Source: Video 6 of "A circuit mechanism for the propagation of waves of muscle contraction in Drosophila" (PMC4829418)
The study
The authors study GDLs, a pair of GABA-positive interneurons in each abdominal segment of the Drosophila larval nerve cord, and test what they do in crawling using imaging, electron microscopy wiring maps and manipulation of their activity.

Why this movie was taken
To activate GDLs in all segments at once in intact larvae and watch behaviour before and during light. First- or third-instar larvae on an agar plate, filmed under a stereo microscope (methods: 30 frames/s; playback speed, scale and clock not given). The grey image shows the larva itself; no fluorescent reporter is described for this movie. Genotypes: GDL-GAL4>UAS-ChR2-T159C (blue light, 460-490 nm) or R15C11-LexA>LexAop2-CsChrimson (yellow light, 540-580 nm). GDL-GAL4 also labels a few brain and subesophageal cells; the text also cites this video for larvae with tsh-GAL80, which removes expression in the nerve cord. The first and last frames each show one larva in different settings, so clips probably follow one another; their order and light timing are unsure.

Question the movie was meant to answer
Does larval movement change when light is applied, in which body parts, and does this differ between genotypes?

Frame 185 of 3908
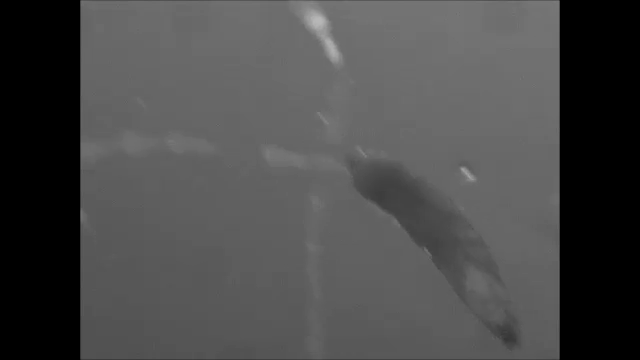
The system is the crawling circuit of a *Drosophila* larva, read out through its body wall. In each segment, motor neurons in the nerve cord drive muscles that squeeze a soft, fluid-filled body. In normal forward crawling, contraction starts at the tail and passes segment by segment to the head, with each segment shortening and then relaxing as the next takes over. GDLs, one pair of GABA-positive and so probably inhibitory interneurons per abdominal segment, are candidates for timing that hand-over.

The title card makes this first animal a control: a third-instar GDL-GAL4>UAS-ChR2(T159C) larva without ATR, the all-trans retinal that ChR2 needs to pass current. Its GDLs should carry a channel that light cannot usefully open, so whatever it does under blue light is mostly an ordinary response to light. It does not separate the nerve-cord GDLs from the other cells the driver labels.

Here the larva lies extended and gently curved on the agar, with its gut darkening most of the trunk. The narrow, dark-tipped end is probably the head with its mouth hooks. No segment is obviously pinched, and a single frame cannot separate crawling from pausing. No light label is shown, so this is the dark baseline.

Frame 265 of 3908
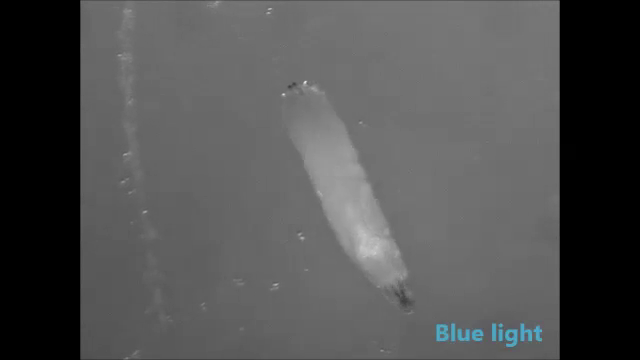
The control larva was crawling forward until the moment the blue light came on. Measured against fixed marks on the agar, its tail, carrying the paired dark spots that are probably the posterior spiracles, gains about half a body length in roughly 70 frames toward the narrow dark-tipped end. This supports the earlier call that the narrow end is the head. The trunk stays near full length while the tail advances in steps, which fits repeated peristaltic strides in which muscle contraction passes headward, though individual waves cannot be followed here. The motor circuit was therefore active beforehand.

The light has only just arrived: the trunk brightens within a few frames of the current one. The brightening is illumination and does not report neural activity. Without ATR, ChR2 should pass little current, so the GDLs should keep their own rhythm. Any change from here on should be the larva's native response to blue light, sensed in other work by the head photoreceptors and by class IV body-wall neurons (PMC7605633). The tail is still moving forward at this frame.

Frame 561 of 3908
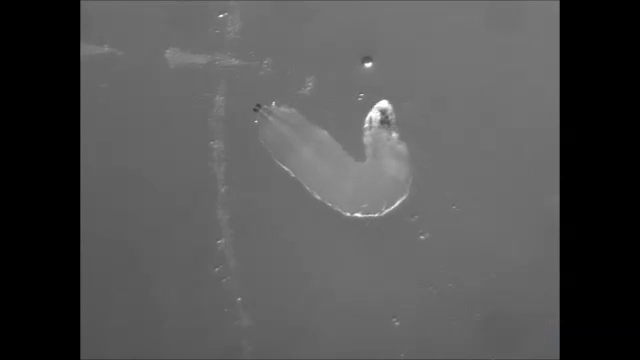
Blue light turns this ATR-minus control from forward crawling to backing up and head casting. The head and anterior trunk sweep strongly to one side, hold the bend, sweep to the other side, straighten, and finally hairpin back to the first. Anterior muscles must therefore contract asymmetrically, one flank shortening while the other lengthens, while the posterior trunk stays fairly straight.

The tail does not just stall: it moves rearward by roughly half a body length against the agar marks. Most of this comes in abrupt shifts of about 0.1 to 0.2 body length, separated by long still periods, and the larva straightens and draws its head back as each one ends. Stepwise backing looks more like backward strides than a passive trunk pushed by the head, although no wave is resolved. In other work, blue light drives backward crawling through head photoreceptors and class IV sensory neurons (PMC7605633), and light increases pausing and head swinging (PMC2711092).

With ChR2 lacking its chromophore, this loss of forward progress for about 300 frames is unlikely to come from GDL output. It sets the standard for later larvae: a halt with head casts is not by itself evidence of a GDL block.

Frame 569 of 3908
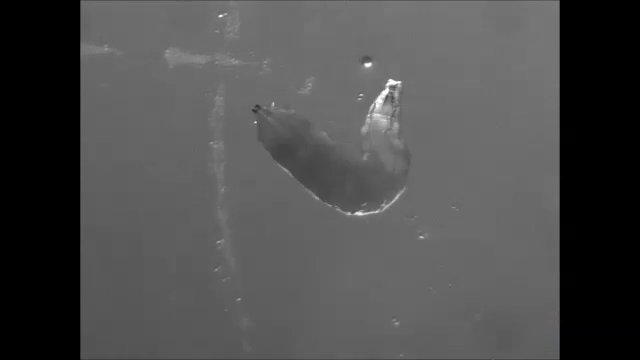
The head and front segments reach forward while the tail stays anchored, so this is a local anterior movement rather than a crawling stride. Over these few frames the blunt, drawn-in head becomes a longer, tapered one with visible segment folds. Its longitudinal muscles are probably relaxing while body fluid, perhaps with circumferential squeeze, pushes the front out. The posterior spiracles barely move against the agar marks and the trunk keeps its bend, with no visible pinch. In other work on larval crawling, head and tail advance nearly together during a forward stride (PMC9199175), so the still tail argues against a restarted wave, though the interval is very short.

The trunk darkens abruptly because the blue light has just gone off. The hairpin bend had already formed under light, so it is part of the light response rather than of recovery. Extending the head along the bend may be the first step of reorientation, now that the stimulus is gone; the next tail movement will show whether crawling follows.

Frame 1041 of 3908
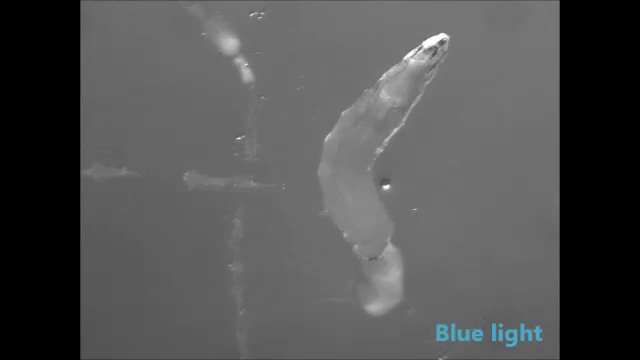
The control larva crawls again in the dark, stops again when blue light returns, and then creeps forward before that light ends. In the dark it completes the hairpin turn, and its tail follows the head round onto a new heading. When light returns the head at once goes from extended to blunt and hooked aside. For about 270 frames the posterior spiracles stay almost fixed, while the head bends deeply to one side, reaches out and draws in repeatedly, then swings to the other. Unlike in the first light period, the tail does not back up, so backing is not a necessary part of the response.

From then on tail and head inch forward together by about 0.15 body length up to the current frame, far slower than the crawl before the first light. A pale patch, probably fluid or gut contents, marks the tail's former resting place. The native light response is therefore probably adapting, or the larva has settled on a heading.

Abdominal crawling and head bending separate here without effective ChR2, so that split cannot by itself be read as GDLs blocking the hand-over between segments.

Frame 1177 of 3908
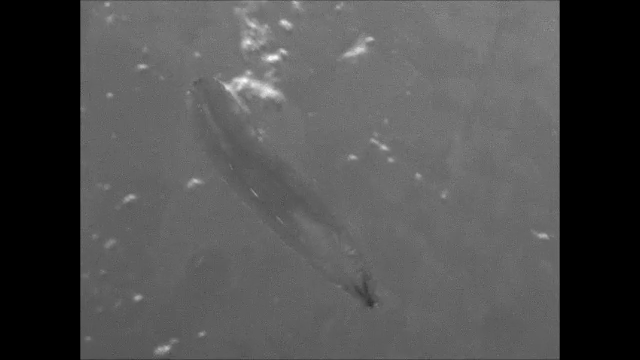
The recording moves to another larva, so this is a new experiment rather than a change in the first animal. Just before the cut, with the blue light off, the ATR-minus larva's tail shifted off the pale patch and slightly forward while its head barely moved. Its posterior muscles were working, but this is not a full stride.

The new clip is labelled as a third-instar GDL-GAL4>UAS-ChR2(T159C) larva given ATR, the chromophore ChR2 needs to conduct. Genotype and age match the first larva, so the intended difference is that light should now depolarise the GDLs. The ATR-minus animal already halted, head-cast and backed up under blue light. To implicate GDLs or other labelled cells, this larva must do something more: lose even slow or backward stepping, change its body tone, or fail to restart while the light stays on.

This larva lies long and nearly straight, its dark mouthpart skeleton showing through the head. With no light label and no obvious bunching, it gives the pre-light baseline.

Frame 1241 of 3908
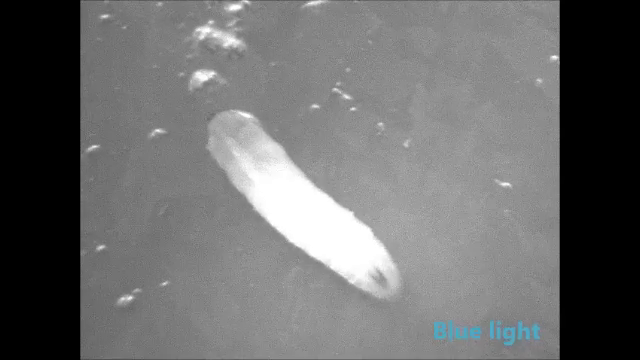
The larva crawls forward in the dark, then halts its tail and draws in its head within about ten frames of blue light arriving. Before light, its posterior spiracles advance past the agar marks in steps separated by near-still moments, gaining roughly a third of a body length while the head extends ahead. This is what repeated headward waves of contraction would produce, so the clip does provide an active baseline.

Under light the tail holds its place, while the front changes from a pointed snout to a blunt dome with the mouthpart skeleton pulled inside, and the body shortens by about a tenth. Anterior retractor muscles are probably contracting, or head extension has been cut short. Simultaneous GDL depolarisation could be blocking the next stride. However, the ATR-minus larva also lost its extended head when its second light came on, so a native light startle is an equally good explanation this early. Glare hides segment folds, so abdominal muscle tone cannot be judged. What happens to stepping while the light stays on will say more.

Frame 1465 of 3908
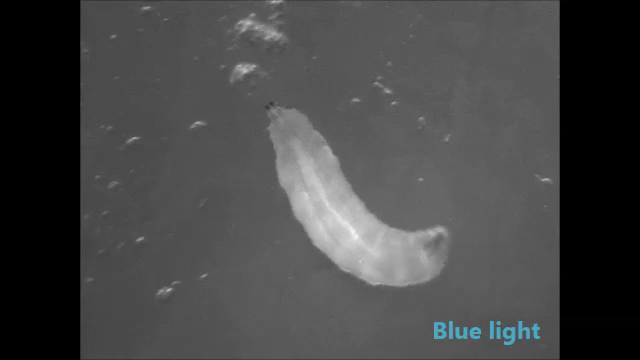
The larva makes no headway under sustained blue light, yet it bends from side to side again and again along much of its length. It curls toward one flank, then the other, back into a deep bend, over into a tight C held for about 70 frames, and back toward the first flank: about four reversals in this light period. Head and tail swing widely around the middle, but when it straightens its tail is at the same agar marks as at light onset. One flank must shorten as the other lengthens, so its muscles are neither limp nor locked in global contraction. Straight, it is about a tenth shorter than before light, so longitudinal muscles may keep some extra tone.

If the GDLs are depolarised throughout, simultaneous GABA release may be blocking the segment-to-segment hand-over while sparing left-right motor commands. A halt alone does not show this, since the ATR-minus larva also lost forward progress. What differs is that this larva neither backs up in steps nor creeps forward, it reverses its bend more often, and its abdominal segments join in. Those differences rest on one larva each, and brief waves could be missed.

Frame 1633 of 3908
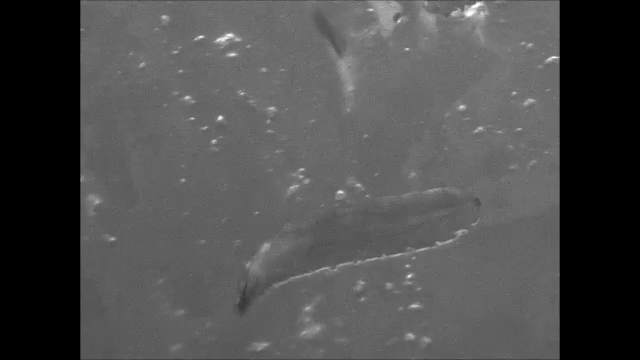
The abdominal crawling circuit restarts soon after the blue light goes off. The larva first straightens, then folds sharply, swinging its head well past the midline to the side opposite its last bend. Its trunk follows the head round onto the new heading, and sustained forward crawling takes over. The agar slides by because the larva is being kept in view. Against its marks, tail and head advance by similar amounts, roughly a third to two-fifths of a body length per 28 frames, while body length stays nearly constant. This fits repeated headward contraction waves, although single waves are not resolved.

Recovery this prompt suggests the halt requires ongoing light, as expected if GDL depolarisation and GABA release subside when ChR2 closes. It is not specific, because the ATR-minus larva recovered in the same way after its first light period, with a fold, a turn and then a crawl along a new heading. Crawling is now faster than the pre-light baseline, perhaps from rebound of inhibited circuits or from arousal by the light.

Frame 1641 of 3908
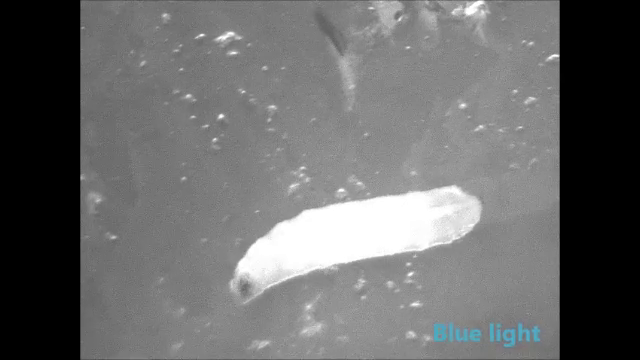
The larva's forward run breaks off as blue light returns: its head pulls back while its tail stays put. Within eight frames, the pointed, extended snout becomes a blunt end with the dark mouthpart skeleton drawn back by roughly 7% of body length, while the posterior end barely shifts against the agar marks. At its recent pace, the larva would have gained about a tenth of a body length, although a normal gap between strides could hide that.

The same head withdrawal followed the previous light onset, so a chance match with the retraction phase of a stride is now less likely, though not excluded. Anterior longitudinal muscles are probably contracting. If the GDLs have just depolarised together, they may be halting abdominal hand-over, with head retraction arising indirectly or from labelled brain and subesophageal cells. A visual startle could also do this. The trunk keeps its gentle curve and near-full length, so there is no sign yet of whole-body contraction or renewed bending.

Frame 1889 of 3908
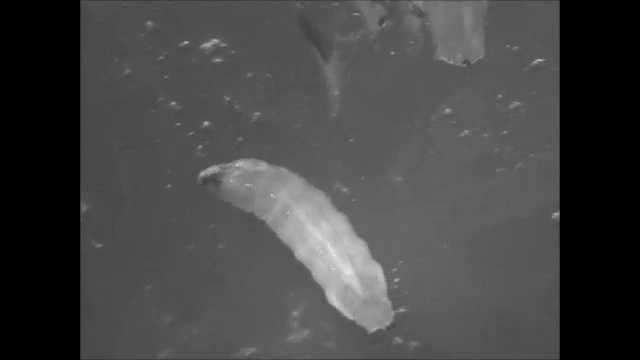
The second light period stops the crawl again, so the interruption is repeatable in this larva: its midbody drifts only about a tenth of a body length in roughly 250 frames, far less than the preceding run would have covered. The head first stays blunt with the trunk nearly straight and a slight lean. The larva then curls into a deep bend toward one flank, straightens, curls deeply the same way twice more, and between and after these bends leans weakly to the other side. The bend spreads into the trunk until the tail curls too, so muscles along one whole flank are probably contracting while those opposite lengthen. Segment folds are now visible and fairly evenly spaced, with no obvious pinch in the sampled frames.

This is consistent with GDL output blocking hand-over without paralysing the body wall. As in its first light period, the tail does not step in either direction, whereas the ATR-minus larva backed up in one period and crept forward in the other. The body is still brightly lit at the current frame although the label has gone, so the reversed curve with the tail swung sideways formed under light and belongs to the bending rather than to recovery.

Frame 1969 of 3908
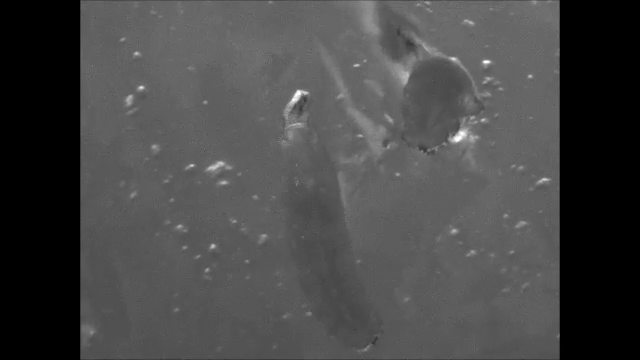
The abdominal crawling circuit restarts in the dark for a second time in this larva, again after reorientation. The light ends within about ten frames of the start of this interval, as the larva and its neighbour darken together. The larva then throws its head to the side opposite its last bend and folds to roughly a right angle, one flank shortening while the other stretches. It swings its head partly back, and its tail follows round the bend onto the new heading. Over the last 40 frames, tail and head each gain roughly two-fifths of a body length past the agar marks while the snout alternates between pointed and blunt, as repeated headward strides would produce.

Recovery within a few dozen frames fits GABA release from GDLs falling as ChR2 closes. In this larva sustained crawling has now returned only after light-off, in two light periods out of two. The fold-then-run itself is not specific, because the ATR-minus larva made the same turn when its first light ended. The ATR-minus animal also went some 270 frames under light before moving forward, longer than either light period here, so the missing restart is suggestive rather than proof.

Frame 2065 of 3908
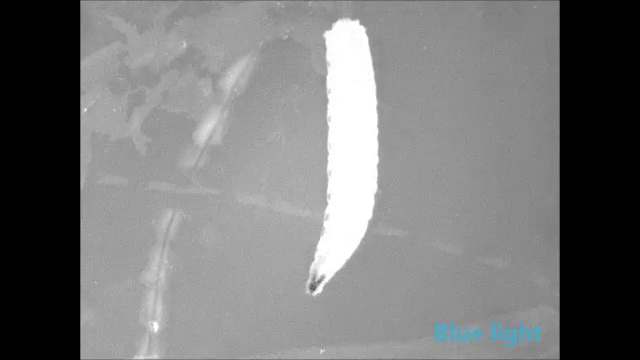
This is a third larva, labelled as a control: GDL-GAL4, tsh-GAL80>UAS-ChR2(T159C), fed ATR. In its nerve cord GAL80 blocks GAL4, so the GDLs should lack ChR2, while any labelled brain and subesophageal cells should keep it. Blue light should therefore leave the segmental GDLs to their own rhythm. Where the ATR-minus larva tested the light response alone, this one tests light and the head neurons together. If it keeps crawling, neither is enough for a lasting arrest; if it stops, the two cannot be told apart.

The light has only just come on, within about six frames of the current one. The larva is long, with its front third gently bent and its head tapered, the mouthpart skeleton near the tip. Its flank shows evenly spaced segment bulges and no obvious pinch. The head is not yet drawn in, but this may simply be too early. One frame cannot show whether it is travelling; tail progress past the agar marks will.

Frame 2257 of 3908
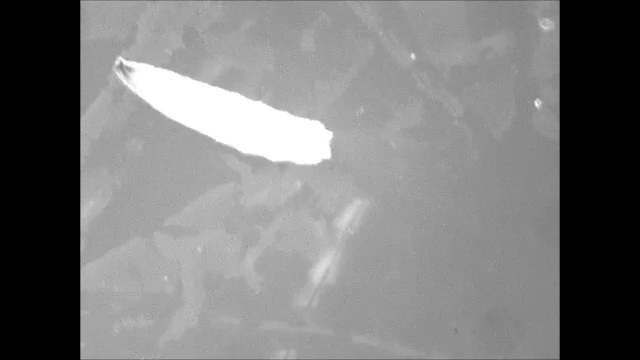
With its nerve-cord GDLs expected to lack ChR2, this control larva turns under blue light and then crawls forward again while the light is still on. Within about ten frames of onset its head goes from long and tapered to blunt, so head withdrawal at light onset does not need nerve-cord GDLs. Its head then swings from one side to the other, and its tail backs up by about a sixth of a body length against the agar marks. It folds into a hairpin, extends its head along a new heading, and its trunk and tail follow. Over the next 32 frames tail and head each advance roughly two-fifths of a body length, as headward strides would produce, and they keep gaining ground afterwards. The label has gone by the current frame, but the body's unchanged glare shows that illumination continues.

Backing and turning resemble the ATR-minus larva's response, so they are probably native light avoidance, with or without help from labelled head neurons. Full-pace crawling under light within about 130 frames contrasts with the ATR-fed GDL>ChR2 larva, which never resumed in light. But the ATR-minus larva took about 270 frames even to creep, so individual larvae clearly differ.

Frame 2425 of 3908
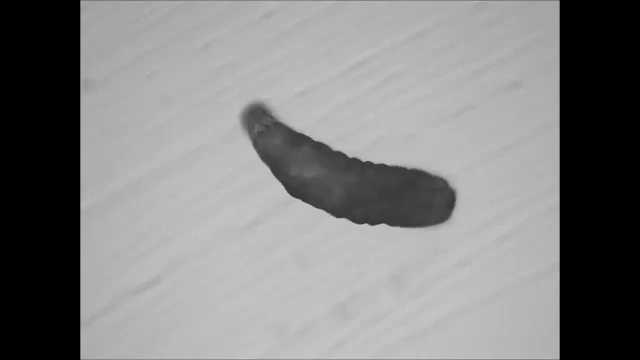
The control larva keeps crawling at nearly the same pace after the blue light goes off. Its body darkens abruptly just after the last frame described, so illumination had outlasted the label. Tail and head continue to advance past the agar marks by roughly 0.3 to 0.4 body length per 28 frames, close to the pace reached under light. Its segmental circuit had therefore already recovered in light, unlike that of the second larva, which resumed sustained crawling only in the dark. This supports a role for nerve-cord GDLs, but modestly. There is one animal per condition, and the ATR-minus larva, with no effective GDL activation, also failed to crawl forward through one whole light period.

The recording then moves to a first-instar GDL-GAL4>UAS-ChR2(T159C) larva fed ATR, testing whether the effect exists at an earlier stage. Its body is gently curved, and the narrower end, probably the head, is blurred as if lifted off the agar. Folds are crowded in the mid-trunk, so those segments may be shortened, but one frame cannot separate a passing wave from resting tone. No light label is visible, so this is baseline.

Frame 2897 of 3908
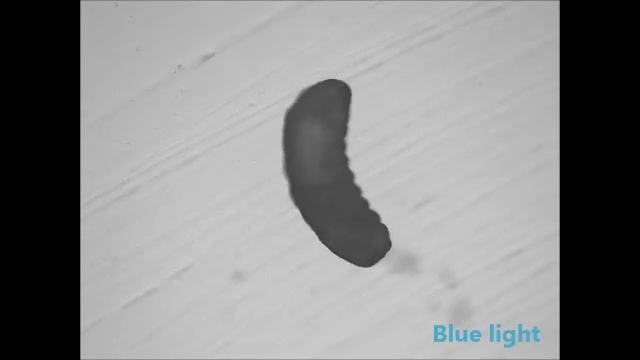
The first-instar larva stops travelling and bends quickly from side to side in two blue-light periods, and crawls in between, so the third-instar behaviour is already present at this earlier stage. It crawls forward before the first light. Under light the head is blunt and drawn in, and the body curls to one flank, then the other, about four reversals in 145 frames, with little net travel. Folds crowd along the inner flank each time, so its muscles are probably contracting. The body also shortens by about 15% and regains its length within about ten frames of light-off, which suggests added longitudinal muscle tone as well as the withdrawn head.

After light-off the snout extends at once, but the tail waits some 50 frames before it advances. Tail and head then gain roughly a third of a body length per 70 frames, as headward strides would produce. When light returns the head withdraws and the side-to-side bending starts again.

Body-wall muscle still works, so simultaneous GDL output may be blocking hand-over between segments. The reversals come three to four times as often as in the ATR-minus third-instar larva, which held its bends for long periods. No first-instar control has appeared, so age could explain that, and brief waves could be missed.

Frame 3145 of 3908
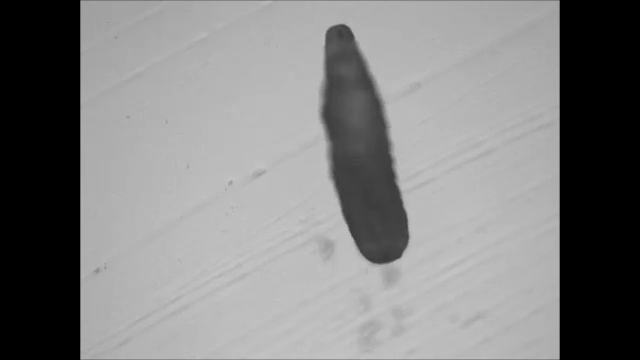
The first-instar larva stays stalled and keeps bending until the blue light goes off, then crawls again, its second recovery outside light. Under light it swings to one flank, over to the other, straightens, and bends again, with no ground gained by the tail, so left-right bending commands still reach the muscles while forward propagation fails. The body is about 15% shorter than when crawling, with both flanks scalloped at the segments. Longitudinal muscles therefore probably keep some tone, although the withdrawn head accounts for part of the shortening.

After one more side bend in the dark, recovery starts at the front: within about 30 frames the snout extends and the body is back to full length while the tail stays put. The tail then steps forward as the head swings aside, and both ends soon advance about 0.2 body length per 41 frames, matching the earlier crawling pace. This fits abdominal hand-over resuming as ChR2 closes and GDL GABA release falls. Repeated shortening and recovery strengthens the link to light, but without a first-instar control does not isolate the GDLs.

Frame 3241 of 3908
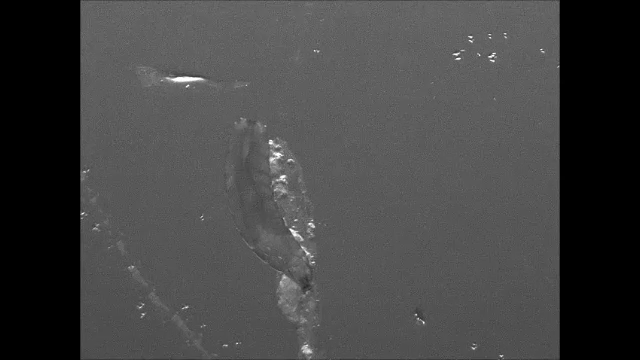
The recording leaves the first-instar larva after its second recovery and moves to a third-instar R15C11-LexA>LexAop2-CsChrimson larva fed ATR, so the differences in posture and surroundings are not a response. This larva tests the GDLs by an independent route. A different driver should share the GDLs with GDL-GAL4 but probably not all of its other labelled cells, and CsChrimson opens under yellow light. In other work, larval light avoidance is strongest to blue and ultraviolet, so a stall here would be harder to explain as avoidance, although some yellow-green sensitivity remains.

The larva lies extended and gently curved, with no obvious pinch or global shortening, and a disturbed, moist-looking track beside it suggests recent movement. The narrow, dark-tipped end is probably the head with its mouthpart skeleton, but travel must confirm this. No light label is visible, so this is probably baseline; one frame cannot show whether the larva is crawling.

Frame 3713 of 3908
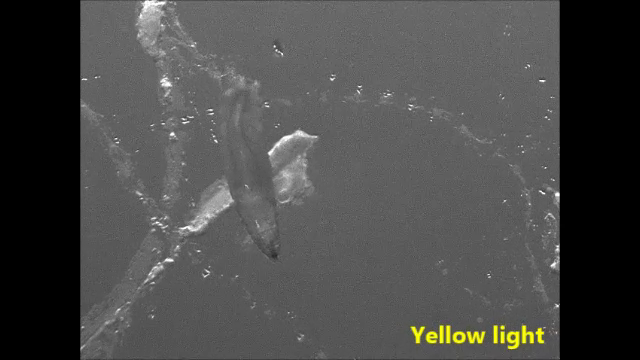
Under yellow light the larva loses most of its net progress because it alternates between turning, backing and forward crawling, not because it stays arrested. Before light, tail and head each advance roughly half a body length per 79 frames past the agar marks, confirming the dark-tipped end as the head and this stretch as active baseline. The agar and trunk brighten slightly as the label appears, and forward movement stalls within about 30 frames. The head bends to one side, then sweeps to the other while the tail shifts rearward by roughly a fifth of a body length. Tail and head next run forward together by about a third of a body length in 50 to 60 frames, close to the baseline pace. The larva then backs by about 0.15 body length with its head drawn in, and recovers about as much by the current frame.

Abdominal segments therefore still produce displacement in both directions, so propagation is at most delayed or intermittently blocked by CsChrimson-driven GDL output. Backing and turning resemble the two blue-light controls, so a native light response, or cells labelled only by this driver, may contribute. The head had also just met disturbed agar, which could prompt a turn, and no yellow-light control is shown.

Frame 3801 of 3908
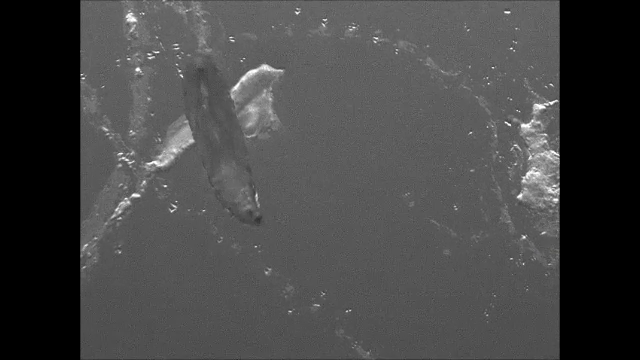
The larva again crawls forward while the yellow light is on, then backs up as that light ends. The tail barely moves at first, then tail and head jump forward past the agar marks in two quick steps of about 0.15 to 0.2 body length, separated by a near-still pause. The label goes just before the second ends, but the scene is still bright, so both steps happen under illumination. While stepping, the larva travels at about its pre-light pace. Together with its earlier forward run in light, this shows segmental hand-over working repeatedly, perhaps because CsChrimson current or GABA release has declined, or because the block was never complete.

The trunk and agar then darken, and within about ten frames the tail shifts rearward by nearly a tenth of a body length, the head withdraws rather more, and the snout turns aside. A backward contraction wave could do this, as could head retraction pulling on a slipping trunk; no wave is resolved. The timing suggests a light-off response, although the same backing and turning also occurred under light. Sustained crawling after light-off is still unseen.

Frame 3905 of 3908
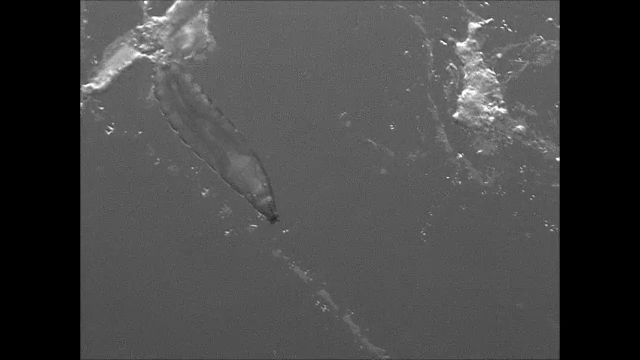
The crawling circuit returns to sustained forward propagation after the light has gone off. The backing does not continue. The head first swings to one side while the tail gains no ground, so one anterior flank is probably contracting. The head then draws in and re-extends along the new heading, and the trunk follows. Tail and head together gain roughly 0.5 to 0.6 body length past the agar marks, in uneven tail advances as the snout alternates between blunt and pointed. This is what repeated headward strides would produce, and once under way the pace nears the pre-light rate. That makes the backing at light-off more likely a brief reorientation.

If the GDLs were driven, GABA release has probably subsided as CsChrimson closed. Yet forward runs had already occurred under light, so darkness may only have ended the interruptions. Across all conditions light disturbs crawling without abolishing bending, and it does so even in the ATR-minus larva. Nerve-cord GDLs are therefore best supported in the blue-light ATR-fed larvae, where stepping itself vanished, and least in this one, which kept stepping both ways and has no yellow-light control.

